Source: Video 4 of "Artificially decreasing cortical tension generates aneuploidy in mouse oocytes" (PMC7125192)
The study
The authors artificially lower cortical tension in mouse oocytes and examine the spindle and chromosomes during meiosis I. One tool is cVCA, a construct that forces Arp2/3-dependent branched actin nucleation at the cortex, displacing myosin-II from it; cVCA oocytes are therefore softer than controls.

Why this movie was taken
It is a laser ablation test of mechanical forces. The cytoplasmic F-actin network was cut along a line of about 15 µm between a spindle pole and the closest cortex, outside the spindle. Top: control oocyte; bottom: cVCA oocyte, both 6 h 30 min after nuclear envelope breakdown. Both markers are grey: Histone(H2B)-GFP labels chromosomes, and a very low dose of EB3-GFP labels the spindle microtubules. F-actin is not labelled and the cut line is not marked. Spinning-disk imaging; the first frame is before ablation, then one every 20 s for 1 min (4 frames). Scale bar 10 µm.

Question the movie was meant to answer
What, if anything, happens to the chromosomes in the minute after the cut, in control and in cVCA oocytes?

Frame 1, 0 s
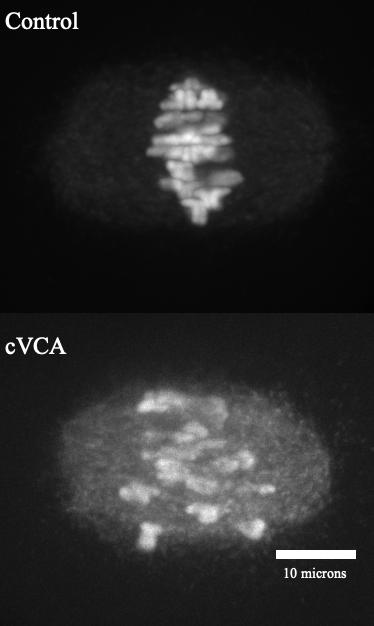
Each mouse oocyte here holds a meiosis I spindle, a barrel of microtubules built without centrioles. It carries bivalents, which are paired homologous chromosomes joined by chiasmata. Kinetochore microtubules pull the homologues toward opposite poles while chiasmata resist, and chromosome-arm motors help bring the bivalents to the equator. Outside the spindle, a cytoplasmic actin meshwork with myosin links it mechanically to the cortex. In other work, this network anchors the spindle and pulls on its poles through myosin-II [PMC8077531], and actin within the spindle supports chromosome alignment. Cutting the network between one pole and the cortex asks whether it transmits force to the chromosomes, and whether a softened cortex changes that force.

Before the cut, the control is in metaphase I: H2B marks bivalents packed side by side in a plate about 12 µm deep at its widest, most stretched along the spindle axis as expected under bipolar tension. In the cVCA oocyte, EB3 outlines a spindle of similar length, about 33 to 35 µm, so bipolarity survives, but its bivalents are scattered over about 19.5 µm, some 1.6 times the control's depth, and some lie at the spindle's edge. They look misaligned rather than segregating, since no two sets have parted. Myosin-II lost from the cortex may have altered forces in the cytoplasmic actin, but delayed congression or faulty attachment could look the same in one frame.

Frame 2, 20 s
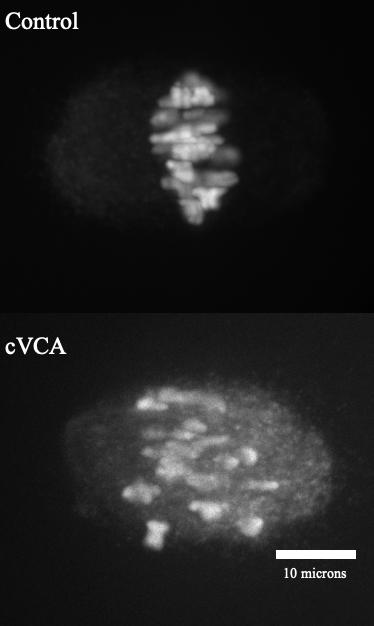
The control plate begins to tighten in the first 20 s after the cut, while the cVCA bivalents rearrange without gathering. Most control bivalents shift by 0.3 to 0.9 µm away from the half-spindle where EB3 has dimmed, those on that face moving furthest, and the plate's greatest depth falls from about 12 to 11 µm. This fits a small recoil once an outward pull is cut, but drift, turning and ordinary metaphase movement could add to it. The cVCA bivalents still span about 19.5 µm. One at the lower spindle edge moves inward along the axis by nearly 0.9 µm and its neighbour by about 0.4 µm, both in the dimmed half, but others move either way by less than 0.5 µm.

EB3 in the dimmed half, on opposite sides in the two oocytes, falls to roughly 30% of its earlier level in the control and 40% in cVCA. The laser probably bleached the side nearest the cut: soluble EB3 in the cytoplasm beyond the dimmed cVCA pole falls too, which microtubule loss alone would not explain. Faint outlines persist at both ends, and neither spindle shortens by more than about 1 µm. Spindle microtubules therefore still hold each overall arrangement. The cut itself is unseen, and faster movement could fall between frames.

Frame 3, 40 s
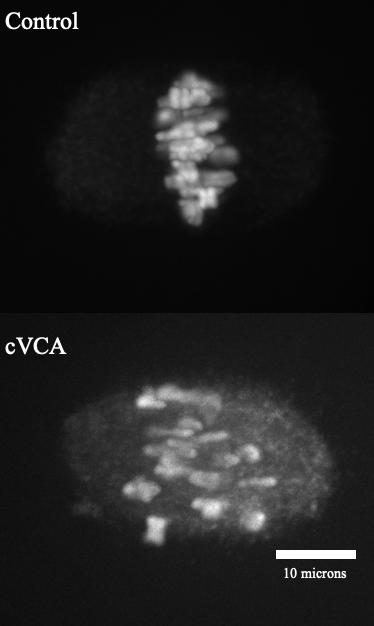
The control plate keeps tightening between 20 and 40 s, now from the face opposite the dimmed half-spindle. Several bivalents there sit about 0.5 to 0.8 µm further inward while the dimmed-side face barely moves, and the plate's greatest depth falls to about 10.4 µm, 1.7 µm less than before the cut. Because successive shifts add up inward, relaxation after release of a pull becomes more likely, although metaphase oscillation, turning or focus remain possible. In the cVCA oocyte, nearly all bivalents move about 0.3 to 0.6 µm in the same direction across the spindle axis, continuing a smaller shift in the previous interval, so the spindle is probably drifting or tilting as a whole. Their spread along the axis, about 19 µm, has hardly changed, and those furthest from the equator have not congressed. One central bivalent now reads as a continuous rod along the axis, so it has turned into focus or come under more stretch.

EB3 has become more even between half-spindles in the control, where the undimmed half falls from about three to two times the dimmed one. In cVCA the dimmed half has barely recovered, still near 40% of the other, which is itself fading. EB3 exchanges at microtubule ends in under a second in vitro [PMC6398475], so this slow return probably reflects the time for unbleached protein to spread through the cell. That favours bleaching over lasting microtubule damage, although regrowth could contribute. Both spindles keep nearly their full length.

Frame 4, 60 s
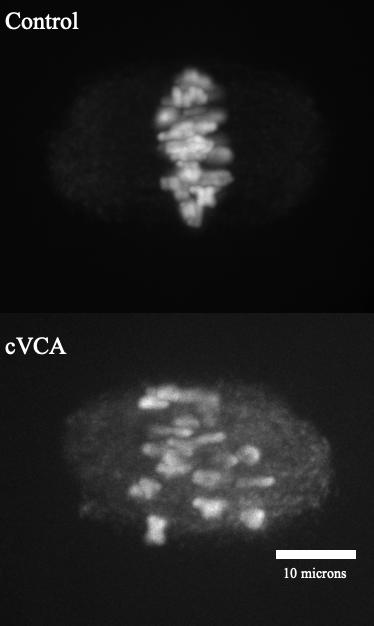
One minute after the cut, the control chromosomes sit closer to the equator than before it. In this interval bivalents on the dimmed-side face move about half a micron further inward, although a lower one on the other face extends outward by a similar amount. The plate's greatest depth is now about 9.8 µm, some 2.3 µm or 19% less than before the cut. The study's uncut control movie shows no such narrowing over a minute, and in its longer uncut recording one-minute falls reach at most 1.9 µm. Loss of an outward pull carried by cytoplasmic actin is therefore a reasonable reading, but the margin over natural fluctuation is small.

In the cVCA oocyte, the bivalents are still dispersed. The outermost one in the dimmed half moves inward by about 0.5 µm and becomes more compact, while those along the lower edge barely move along the axis. The spread is about 18 µm, 1.5 µm or 8% below its starting value, so any release is proportionally weaker than in the control, and turning can mimic it: one bivalent now shows a clearer loop.

The control's dimmed pole lies about 1.3 µm further in than at the start, though weak EB3 makes that edge uncertain. EB3 still fills both bipolar spindles. The dimmed half remains weaker than the other, slightly in the control and at little more than half its level in cVCA. Spindle microtubules and chromosome attachments probably hold the overall arrangements, but one cut leaves other actin intact and cannot exclude slower actin-myosin effects on alignment.

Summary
A mouse oocyte's meiosis I spindle holds bivalents under opposing kinetochore pulls, which chiasmata resist. Cytoplasmic actin and myosin outside the spindle can also load it. At 0 s, the control holds a metaphase plate about 12 µm deep at its widest. The cVCA bivalents are scattered over about 19.5 µm on a spindle of similar length, so bipolarity has survived without good alignment. By 20 s, EB3 dims in one half-spindle of each oocyte, probably through laser bleaching. The halves become more alike in the control by 60 s but stay clearly unequal in cVCA, where the dimmed half barely recovers.

Small inward shifts add up over the minute. The control plate narrows at each step, to about 11, 10.4 and 9.8 µm, as outer bivalents on both faces end about 1 to 1.3 µm further in, some through turning. In cVCA, one lower bivalent moves in by nearly 0.9 µm by 20 s, and a neighbour by a similar total, about 0.4 µm early and 0.5 µm between 40 and 60 s. Nearly all cVCA bivalents also drift together across the axis by about 0.4 to 1.3 µm. No bivalents separate, both spindles stay bipolar and close to their original length, and the cVCA set remains misaligned at 60 s.

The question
Chromosomes move slightly toward the equator after the cut, most clearly in the control. Its plate loses about 2.3 µm, or 19% of its depth. The cVCA spread falls by about 1.5 µm, or 8%, to 18 µm, and no plate forms. The study's uncut control movie shows no narrowing over a minute (about 13 to 14 µm), and neither does its cut control at the earlier 3 h stage (12.2 to 11.9 µm). In its longer uncut recording, the largest one-minute falls are about 1.9 µm in the control and 1.3 µm in cVCA, so both cut oocytes slightly exceed natural fluctuation. The likeliest reading is that cytoplasmic actin transmits an outward pull to the chromosomes, and that cutting it lets the plate relax inward. The proportionally smaller cVCA response is compatible with weaker force transmission in a soft oocyte, but could equally reflect its chromosomes' poorer attachment. One oocyte per condition, an invisible cut, turning, and focus change prevent a firm conclusion.

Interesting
First, bivalents on the dimmed side, probably nearest the cut, move inward in both oocytes, and the control's dimmed pole appears to draw in by about 1.3 µm. The control's other face follows mainly between 20 and 40 s, and one upper cVCA bivalent opposite also moves in. This may mean local release of load that then spreads. Confidence is low, because weak EB3 blurs the pole's edge. Three-dimensional tracking with labelled actin, cuts at either pole and sham cuts would test it.

Second, some off-equator cVCA bivalents are rods along the spindle axis, while one at the lower edge stays compact and cross-shaped. Some may be bioriented but poorly centred, and others weakly attached. Confidence is moderate for the shapes and low for attachment. Kinetochore labelling, cold-stable microtubules and inter-kinetochore distances would distinguish these.

Third, EB3 recovers over tens of seconds, although it exchanges at microtubule ends in under a second in vitro [PMC6398475]. The dimmed control half rises while the other falls, as if bleached and unbleached protein slowly mixed through a shared pool. In the study's actin-labelled cut, the probe is also lost over a wide zone reaching the spindle, so broad bleaching is expected. Confidence is moderate, because microtubule loss and regrowth could contribute. Low-power bleaching without cutting, alongside a tubulin marker, would separate them.

